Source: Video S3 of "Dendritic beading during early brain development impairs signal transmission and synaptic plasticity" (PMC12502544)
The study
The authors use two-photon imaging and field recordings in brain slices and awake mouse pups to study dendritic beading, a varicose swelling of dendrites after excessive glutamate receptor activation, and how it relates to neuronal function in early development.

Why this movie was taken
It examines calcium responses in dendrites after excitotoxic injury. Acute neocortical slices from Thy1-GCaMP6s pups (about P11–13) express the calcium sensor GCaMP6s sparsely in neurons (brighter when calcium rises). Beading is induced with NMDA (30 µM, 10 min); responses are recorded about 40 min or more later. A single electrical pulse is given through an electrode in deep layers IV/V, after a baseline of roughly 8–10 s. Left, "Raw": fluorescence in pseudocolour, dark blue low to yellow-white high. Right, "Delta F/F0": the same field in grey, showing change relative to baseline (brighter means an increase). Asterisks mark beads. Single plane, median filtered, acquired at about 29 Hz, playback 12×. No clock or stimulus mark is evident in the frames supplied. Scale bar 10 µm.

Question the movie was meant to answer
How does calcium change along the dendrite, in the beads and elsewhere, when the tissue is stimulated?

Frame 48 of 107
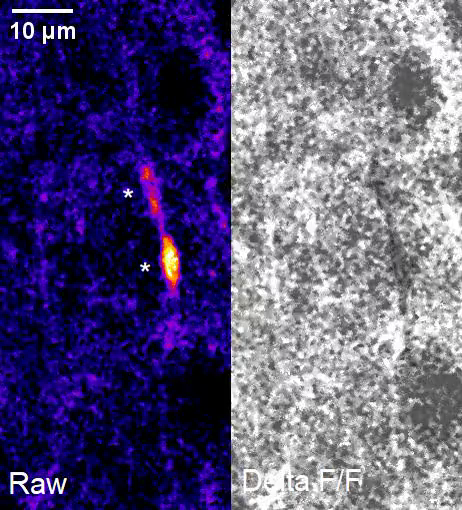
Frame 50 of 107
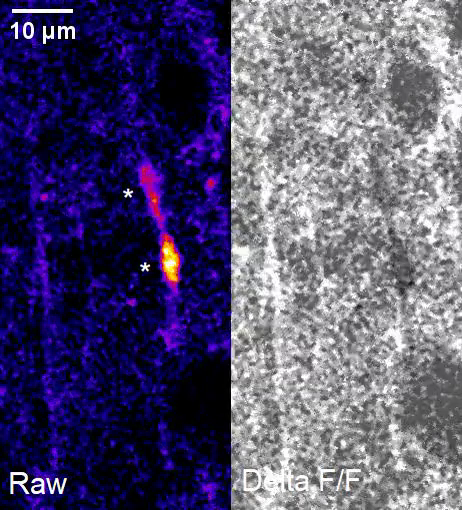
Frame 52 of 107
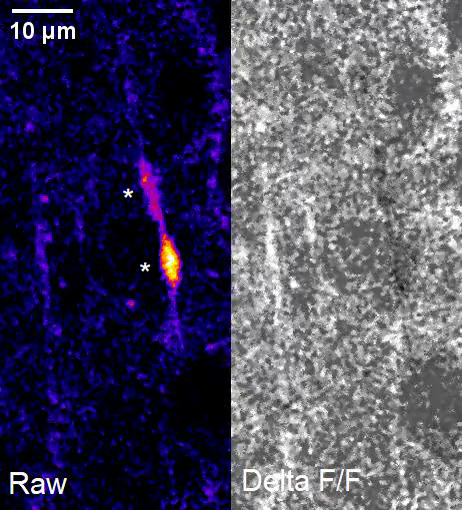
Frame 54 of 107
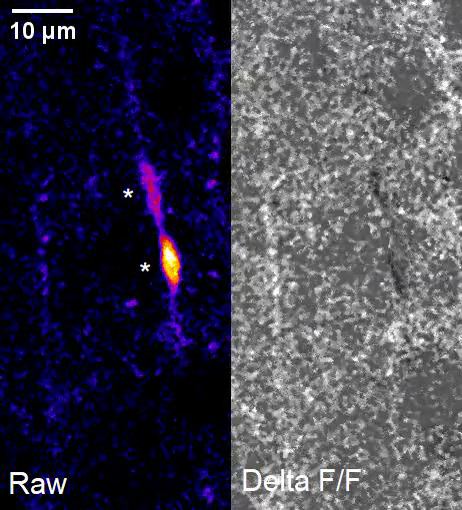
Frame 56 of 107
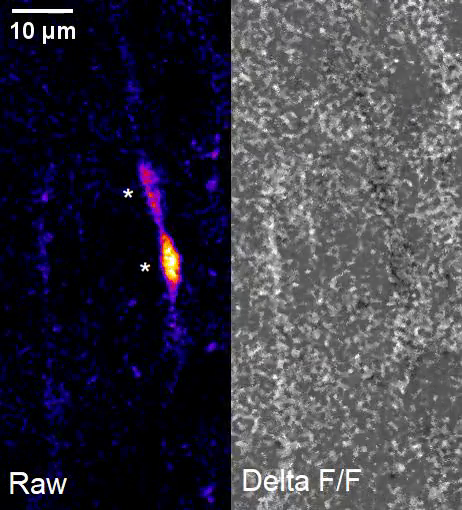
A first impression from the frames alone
The brightest bead stays silent while the tissue around it responds. Frames: calcium rises across the neuropil at frames 47-48. The lower bead stays within its resting raw range, appears as a dark Delta F/F0 silhouette, and shows no late rise as the rest decays. Inference: the bead has lost synaptic drive, no longer receives conducted depolarization, or has inactivated or depolarized calcium channels, so a swollen dendrite can be silent in tissue that is still excitable. Alternatively, its high baseline shrinks the ratio or its sensor is near its ceiling. It also lies beside an area of weak haze, so it receives little overlapping light. One dendrite with no response recorded before injury cannot settle this.

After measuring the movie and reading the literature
Swollen dendrite bead silent while tissue responds
After an excitotoxic injury, one bright swollen bead on a nerve-cell dendrite shows no detectable light increase beyond background haze when a pulse makes the surrounding tissue light up; the source paper itself reports this, and neither movie can show whether calcium is truly unchanged or the sensor has little room left to brighten.

The tests that would identify the cause cannot be run on these movies: there is no sensor-ceiling calibration, no calcium-insensitive fill, no voltage, and no recording before injury. What can be tested is whether the bead's fluorescence changes.

A pulse makes the neuropil light up at frames 46-47 and decay over about fifteen frames. The brightest bead (1 of 1, one trial) does not visibly join in. From 183.8 at rest it changes by +5.7 in frames 47-50, within resting variation (SD 4.3, maximum +8.7) and equal to its local ring, +6.0. Most random neuropil patches of the same shape rise at least as much (78%). An injected +23, the size seen in the shaft below, is always detected; +10 is found in 80%, so a rise of a few percent could hide. Clipping and movement are excluded.

Against a simple story, only one of four other regions on this dendrite, the shaft below, rises beyond neuropil haze. The upper bead (+16), neck and upper shaft rise above their own resting noise but not above random neuropil. The lower bead also sits slightly high at frames 55-58 (+8.6), within resting extremes.

In Movie S4, 20 of 20 bright puncta change less than their surroundings (after removing a drawn box found). Measured against the nearest dark cell interior, 9 of 20 punctum cores show no excess and 11 of 20 a small one, median about +6; whole puncta, edges included, show an excess in 19 of 20. S4 beads are thus strongly muted relative to responding dendrites (+181 or more) rather than proven silent.

I favour persistently high calcium that prevents a normal further transient (0.55, inferred). Limited sensor headroom is a serious rival (0.3): response falls with resting brightness in both movies. S4 beads rest dimmer than responding dendrites at peak, which argues against full saturation only if sensor amount and volume match. Lost drive, blocked conduction and channel inactivation remain inseparable.

The source paper reports exactly this finding. Its text says transients were absent in beads; Fig. 6H plots this dendrite with a flat bead trace; the legend tells viewers that beads stay black. It offers similar causes and leaves the mechanism open. A related paper showed whole calcium-filled neurons silent. Only a caveat about haze and headroom is left, so the score is low.

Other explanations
1. Little sensor headroom in the bead (0.3 as main cause). For: GCaMP6s is high-affinity (established knowledge); response falls smoothly with resting brightness, S3 +18 at F0 20-40 to +7 above 130, S4 +92 at 20-40 to +28 at 130-180 (the bin above 180 is contaminated by overlay). Against: S4 beads are dimmer than responding dendrites at peak, decisive only if sensor concentration and filled volume match.
2. Ratio shrinkage alone (0.05). +23 on 184 would be only 12%, but that raw rise is missing and would have been detected. It partly explains the upper bead's dark silhouette: it does rise +16 raw.
3. Display clipping, focus or motion (under 0.03): against, checks.
4. Dead or detached segment (0.1). Against: the shaft below clearly brightens beyond haze. For: the shaft above and neck do not exceed haze.
5. Loss of synaptic drive, or conduction block at the bead: untested. Signals appear together at frames 46-47 and no direction of travel or voltage is recorded. The shaft above being no brighter than haze fits a block but equally fits weak drive or poor sensitivity.

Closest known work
PMC12502544 (source, opened, Results and Discussion read): same observation, same dendrite, similar proposed causes. Nothing is left as new except a caveat on headroom and haze.
PMC11232372 (opened at passages): whole GCaMP-filled neurons with tonically high signal give no transients to NMDA puffs or 4-AP (39 neurons, 7 slices), dark in dF/F0 in its Movie 1. Same: bright structures silent amid responding tissue. Differs: whole somata after slicing trauma, not beads.
PMC8979587 (abstract only): bAPs fail to evoke calcium in some L2/3 branches; no injury or beads.
PMC11816953 (abstract opening only): excitotoxic dendritic blebbing through NMDAR/TRPM4; no evoked bead calcium in the part seen.

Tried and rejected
Other colour maps. Display clipping, movement, area change. A late lower-bead rise at frames 55-58 (+8.6): unusual (1.6% of resting windows) but within extremes and the size of haze, so not claimed. My earlier statement that S4 beads are 'about zero' net of haze: withdrawn, since 11 of 20 cores and 19 of 20 whole puncta show some excess. My earlier 21 of 21: one was the ROI box. The upper bead, neck and upper shaft as positive controls for dendritic response: withdrawn, not above random neuropil. The S4 link between beads rises +65 against a ring at +133, so the thin link is not clearly silent. Dark-soma haze control in S3 fails on the display floor (+0.6). Literature searches found no earlier evoked-calcium recording inside beads; these covered titles and abstracts of open papers only.

